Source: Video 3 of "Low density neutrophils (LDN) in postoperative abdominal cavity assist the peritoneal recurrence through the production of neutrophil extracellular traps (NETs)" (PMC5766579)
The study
The authors collect low density neutrophils (LDN) from peritoneal lavages of patients after gastric cancer surgery and study how they, and the extracellular DNA traps (NETs) neutrophils can release, interact with human gastric cancer cell lines.

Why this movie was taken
It appears to belong to the co-culture follow-up of the adhesion assay. LDN were cultured for 2 h on poly-L-lysine coated plates, tumour cells were added for 5 min, the wells were washed, and culture continued in DMEM with 10% serum under a time-lapse system. The caption says only "Video 3"; the line (probably MKN45 or OCUM-1) and the exact condition are not stated. One greyscale transmitted-light panel, apparently phase contrast; no fluorescent marker is visible, so NETs are not labelled. No label says which cells are which. The printed clock runs from 07h24min to 35h36min, about 6 min per frame; its zero point is not stated. No scale bar.

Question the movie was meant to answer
What happens over time to the tumour cells and the neutrophils sharing the dish?

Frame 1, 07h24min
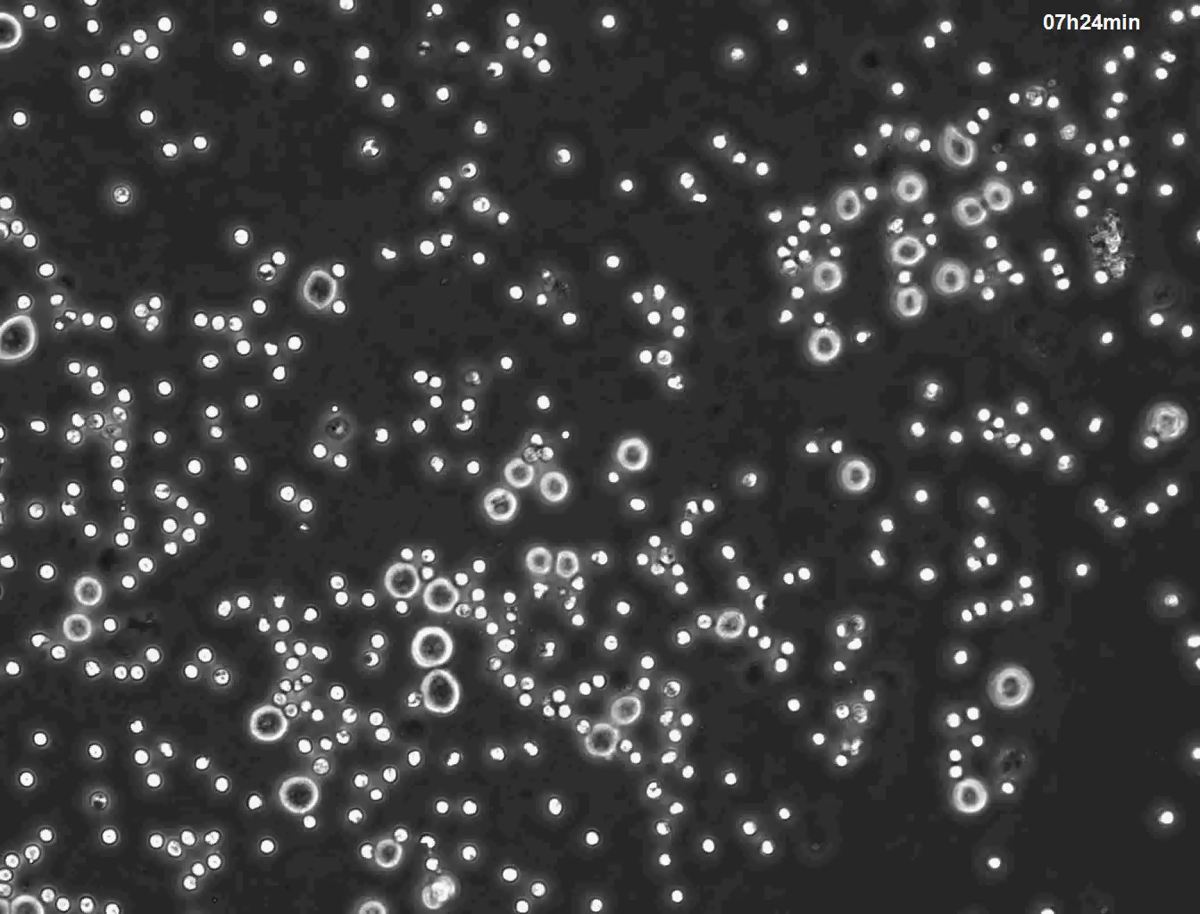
This dish holds two cell populations that meet in the abdomen after gastric cancer surgery. The few dozen large round cells are probably the gastric cancer cells, and the hundreds of small, compact, strongly refractile cells several times narrower are probably the low density neutrophils; I infer this from size and number, since nothing is labelled. Neutrophils are short-lived, non-dividing cells that crawl, engulf and degranulate, and can expel chromatin studded with granule proteins as NETs. Tumour cells can divide for as long as they survive. Because the wells were washed after only 5 min of contact, the tumour cells present were presumably those caught quickly, by NETs, by neutrophil surfaces or by the poly-L-lysine itself. The experiment asks whether that capture kills them, merely holds them, or leaves them free to grow.

At this point the tumour cells look intact, with smooth, continuous outlines, but they remain rounded and barely spread, singly or in loose groups. Many lie beside neutrophils, though others have few neighbours. Most neutrophils are rounded rather than polarized for crawling. A minority look granular, lobed or faded, and may be dying or have released their contents. Unlabelled NETs would be nearly invisible here, so tethering cannot be judged yet.

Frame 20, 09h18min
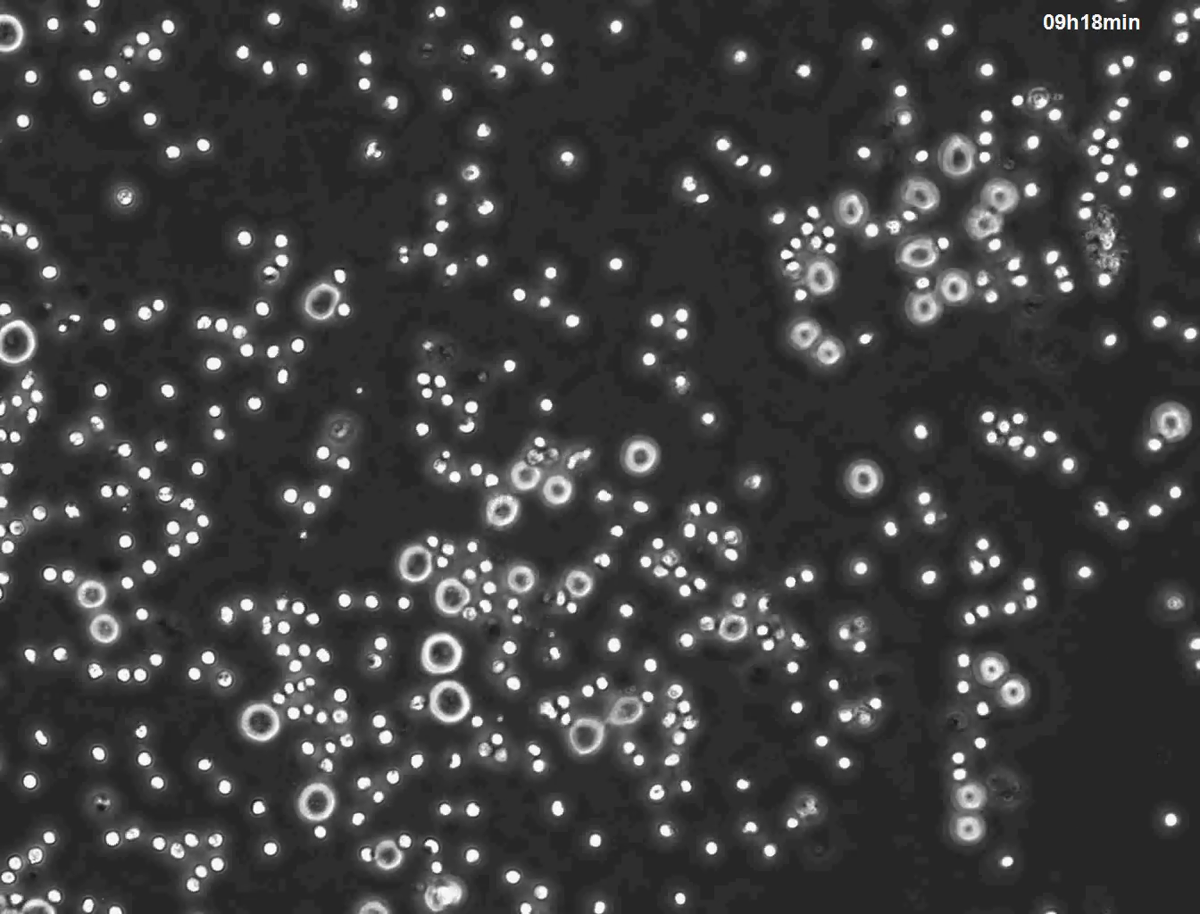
At least three tumour cells divide in this interval, so being caught among neutrophils has neither killed them nor stopped their cell cycle. One isolated cell has already become two by 07h42, one at the edge of the largest tumour-cell group has split by 08h24, and a third, beside a short row of neutrophils, cleaves between about 08h24 and 09h00. Each leaves two smaller, smooth-edged daughters lying close together, as expected when cytokinesis shares out one cell's volume; fragmentation by apoptosis would give blebs and debris instead. This strengthens the identification of the large cells as cancer cells. Their roundness is not just mitotic rounding, since most stay round without dividing, probably because they attach weakly.

The neutrophils do not multiply. Many hold their places, but some shift and a few elongate briefly, so part of the population can still crawl. No tumour cell is visibly lysed or engulfed, and tethering by NETs remains untested.

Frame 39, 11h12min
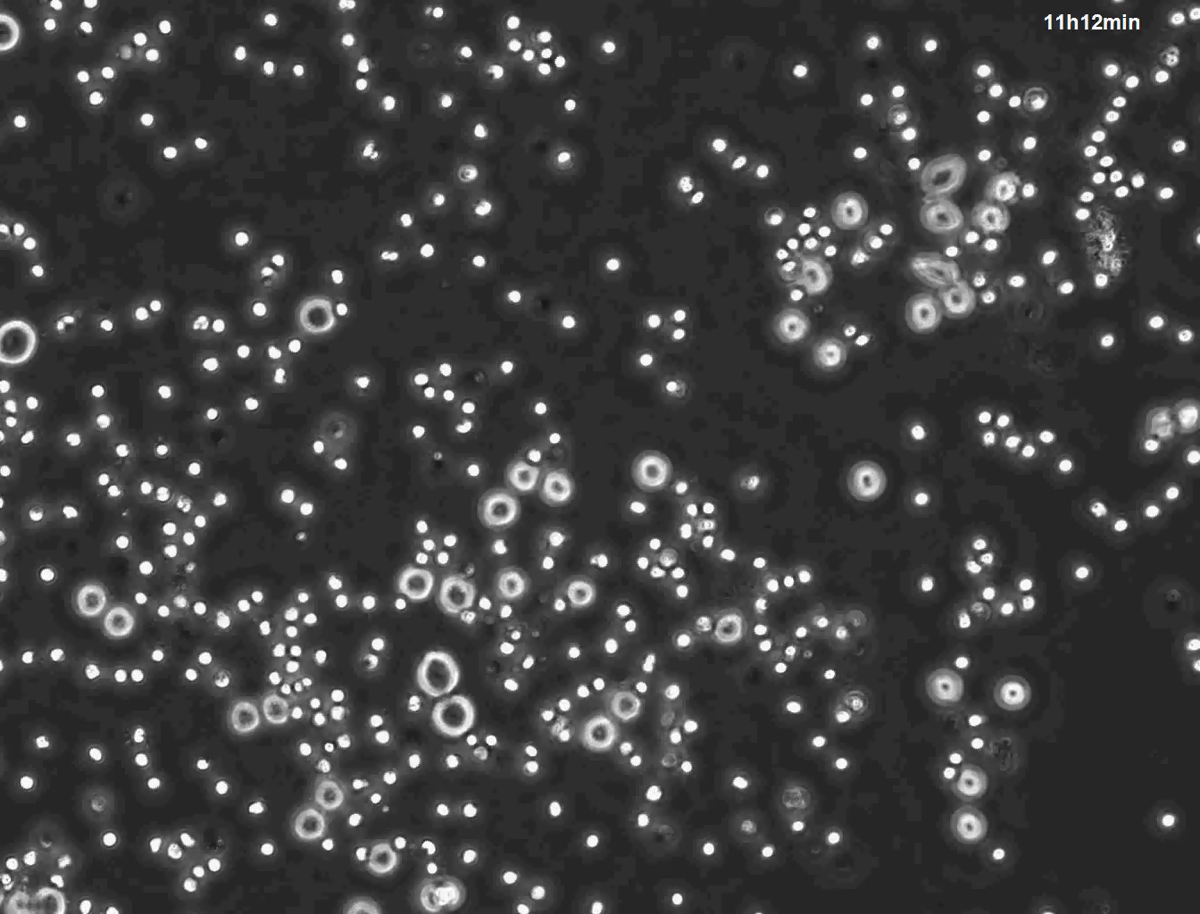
The tumour cells keep cycling, and some now begin to spread. Two large round cells beside neutrophil clusters each cleave, one at 09h48 and the other at 10h06, into paired, smooth daughters that remain intact an hour later. A third, at the edge of the view with a neutrophil against it, elongates at 10h54 and is two bodies by 11h00. In the loose upper group, several tumour cells change from rings to flatter, angular or elongated shapes, so adhesion and actin-driven spreading are probably overcoming their weak attachment. The pair born at 07h36 draws apart to about two cell widths, while the sisters from the row beside neutrophils move only about one cell width apart, so any tether there is not rigid.

Most neutrophils remain compact and nearly stationary, but a few die in place: one fades from bright to grey to dark between about 10h00 and 11h12 while its neighbours stay bright, as expected when a cell's membrane fails and its contents leak out. By contrast, a thin, granular cell crawls through them, covering about six tumour-cell diameters in an hour, with a small bright body at its front. It may be a monocyte or macrophage, since low density neutrophils co-sediment with mononuclear cells [PMC8285102], although a flattened neutrophil is possible; engulfment is not clear. I see no tumour cell being lysed.

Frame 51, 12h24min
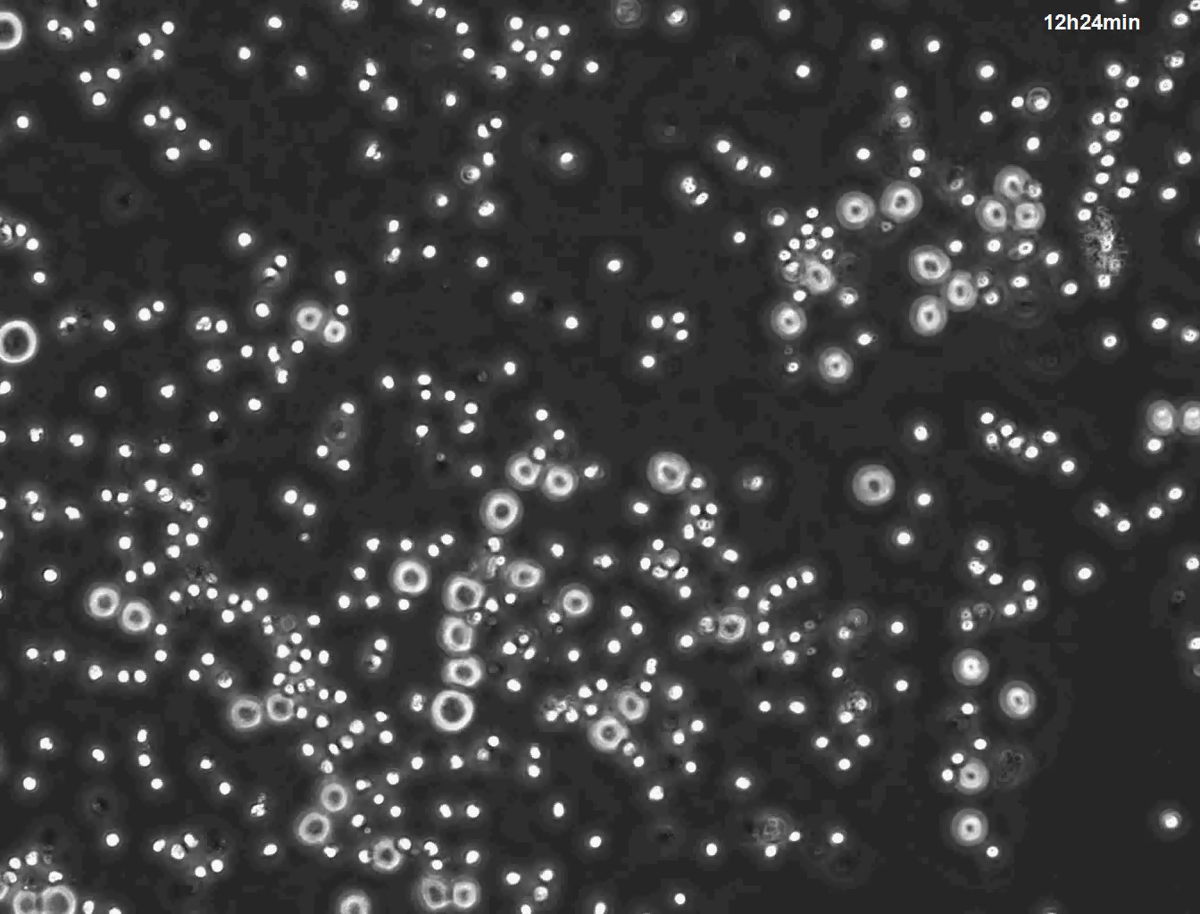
The tumour cells keep multiplying, and one shows most of a mitotic sequence. The upper cell of the large pair rounds and enlarges from about 11h36; at 11h48 to 11h54 a straight bar crosses its centre, most likely the chromosomes lined up as a metaphase plate. It cleaves at 12h06 into two rough-surfaced daughters, and both are nearly smooth and intact by 12h24. Mitotic cells in other systems swell and stiffen their cortex, then release pressure through blebs at the poles as they divide [PMC7423972], so this roughness is probably cortical blebbing; its rapid resolution argues against apoptosis. A second cell, touching a neutrophil, has split into a close pair by 11h48. At the lower edge, two bodies that have overlapped since the start slide apart at 11h18 into two ring-shaped cells; they had probably divided earlier and lain partly stacked.

The flattening I described in the upper group proves transient: its elongated cells round up again by 12h24, one after moving about a cell width. They are probably cycling between weak adhesion and contraction rather than settling into stable spreading.

Most neutrophils remain compact, with only local shifts. I see no tumour cell lysed; neutrophil contact does not prevent division here.

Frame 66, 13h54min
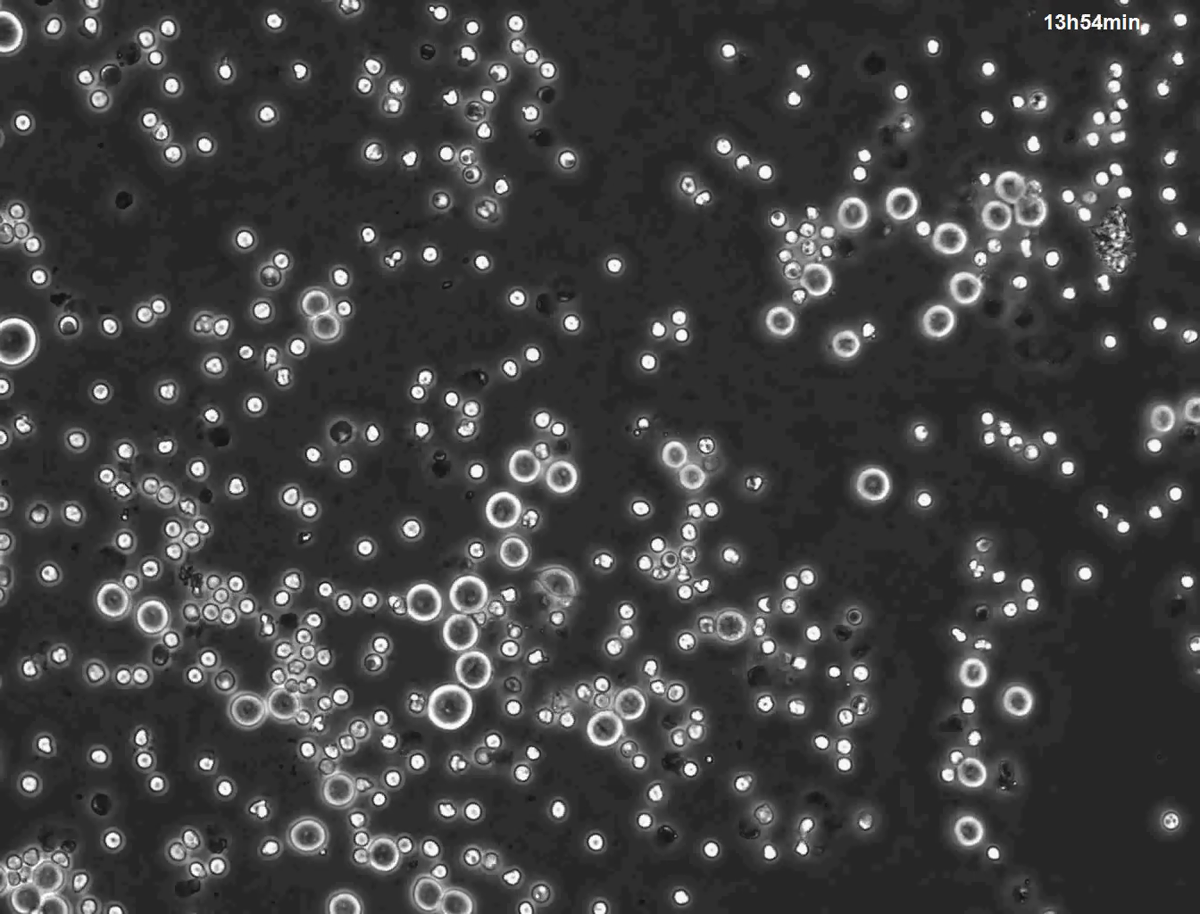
The tumour cells go on dividing, and one now spreads further than any seen so far. The large cell above the central neutrophil cluster becomes lobed at 12h36 and is two compact bodies by 12h48; at 13h12 they are two smooth daughters, still paired and intact at 13h54. Because the view is refocused at 13h12, when the smoothing happened is uncertain, but the intact pair favours cytokinesis over apoptosis. The sharper view also shows another central tumour cell covered in small blebs at 13h12 and smooth by 13h24 without dividing. Blebbing is therefore not specific to cytokinesis here; a passing rise in cortical contraction could cause it.

Just below, the two neighbouring tumour cells diverge. From about 13h12 one flattens and elongates, becoming a broad, angular, less refractile cell by 13h54, probably because integrin adhesion and actin-driven protrusion now outweigh cortical tension. The other stays round and moves away. In the upper group, one cell shifts about a cell width, so it is not rigidly held.

Neutrophils mostly remain compact; their new ringed look follows the refocus, not swelling. The refocus also reveals phase-dark bodies among them. At least some are dying neutrophils: one beside the spreading cell turns from bright to dark between 13h30 and 13h42, in steady focus.

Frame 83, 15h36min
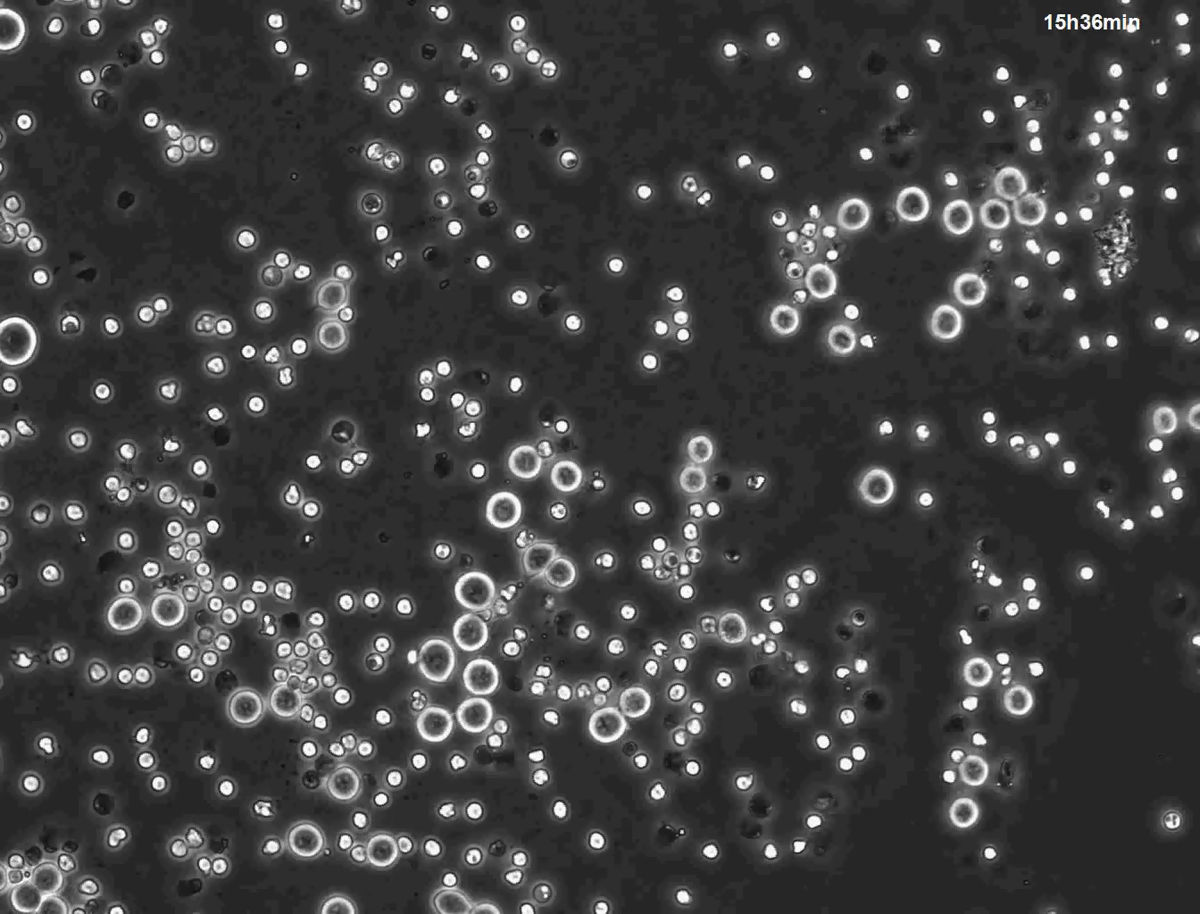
The tumour cells keep dividing while their shapes and contacts keep changing. The largest cell, at the foot of the central group, stays round until about 15h00, is two slightly irregular bodies by 15h18, and by 15h36 has become two smooth, intact daughters. Its large size beforehand was therefore probably mitotic swelling.

The broad, flattened cell retracts from about 14h30. It becomes compact and angular and moves toward its former neighbour, which briefly elongates; the two touch by 15h18. So even this spreading was temporary, and weak matrix adhesion probably yields to contraction, while cell-cell contact, perhaps through cadherins, may then hold the pair. Similarly, one upper-group cell shifts by about a cell width to join a row.

A tumour cell beside the central column moves along it, and from about 14h48 a small bright body, probably a neutrophil, stays on its margin. That suggests physical attachment, but does not show NET tethering or killing. Most other neutrophils remain compact, and I see no tumour cell lysed.

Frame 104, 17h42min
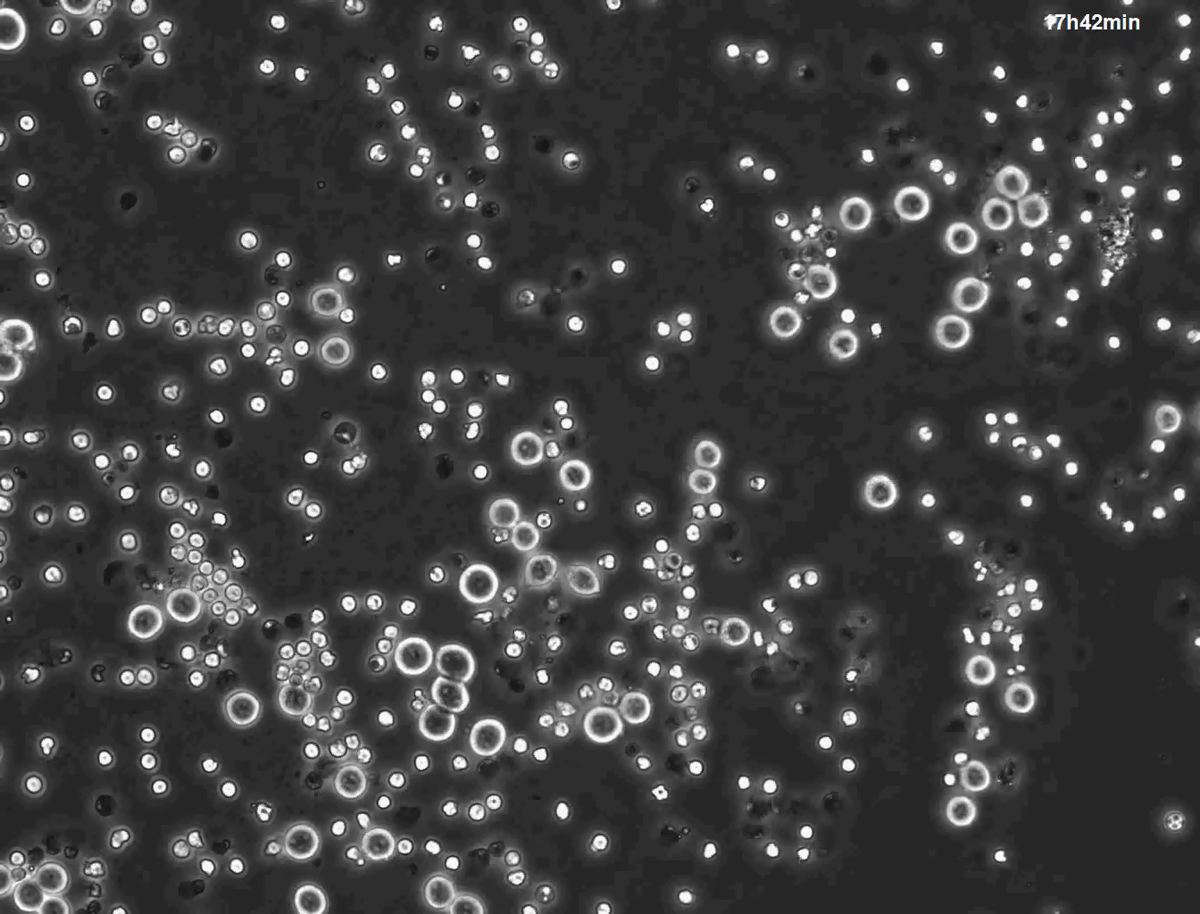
The tumour cells continue to divide beside neutrophils, now 17 hours into the clock. The round cell above the central pair and the large cell at the left edge are both single at 17h24. The first is two bodies by 17h30 and smooth by 17h42; the second pinches at 17h36, and its daughters are still rough between them at 17h42, consistent with late cytokinesis.

The central pair weakens my suggestion that cell-cell adhesion might hold it: the partners part by 16h12. One stretches into a pointed spindle until about 17h24 while the other rounds up; by 17h42 the first has nearly rounded and the second is angular. Each probably alternates between adhesion-driven spreading and actomyosin contraction. Nearby, one cell leaves the column and joins a tight group of four by 17h00, while another moves away, so contacts remain exchangeable.

Some neutrophils gather into rows and denser clusters, notably beside the left-hand tumour pair. Crawling, chemotactic clustering or pulling by unseen NET strands could explain this. Others turn phase-dark one at a time among bright neighbours, so the population is slowly dying. No tumour cell is visibly lysed.

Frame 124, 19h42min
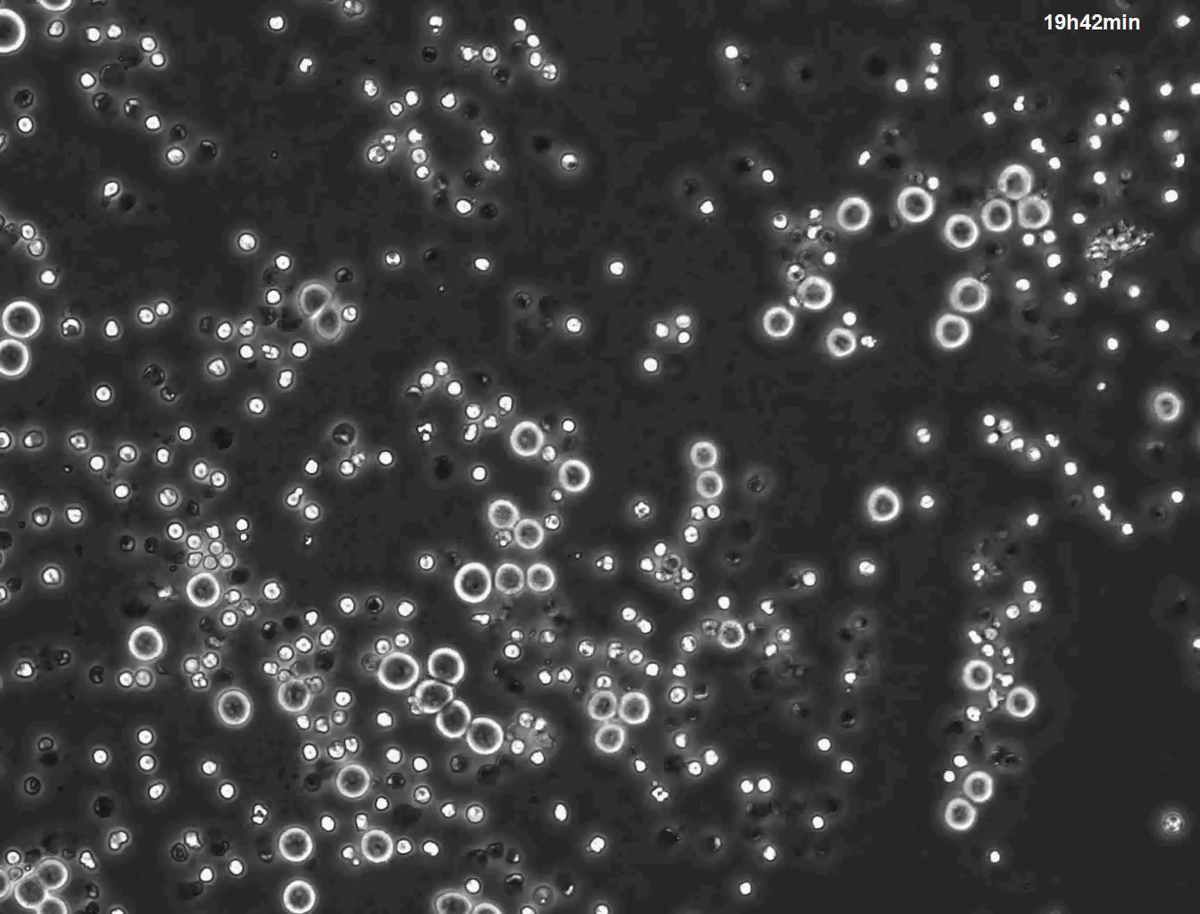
The tumour cells keep dividing and rearranging their contacts, still without lasting harm from nearby neutrophils. The large cell of the lower pair lengthens by 18h24 and is two bodies by 18h30, making a group of three. One of the upper cells of this group blebs strongly from about 19h00 to 19h18, with granular material against it, but is smooth by 19h24, so the disturbance is reversible; all three are intact at 19h42.

The angular central cell rounds by 18h00 and rejoins its partner; the two then move together to form a row with a larger neighbour. The tight group of four opens into a chain that meets a fifth cell, while two upper-left cells join by 18h24 and stay together. Probably weak, renewable cell-cell adhesion competes with contraction and motility.

The dense neutrophil cluster beside the left-hand tumour pair thins, so it was not a stable aggregate; dispersal, lysis or uptake could explain this. A granular cell with two or three small cells close to it lies against the dividing pair until 18h42, then moves away with them and settles beside the chain by 19h24. Such joint movement suits a phagocyte, perhaps a macrophage, dragging neutrophils that stick to it, but I cannot see engulfment directly.

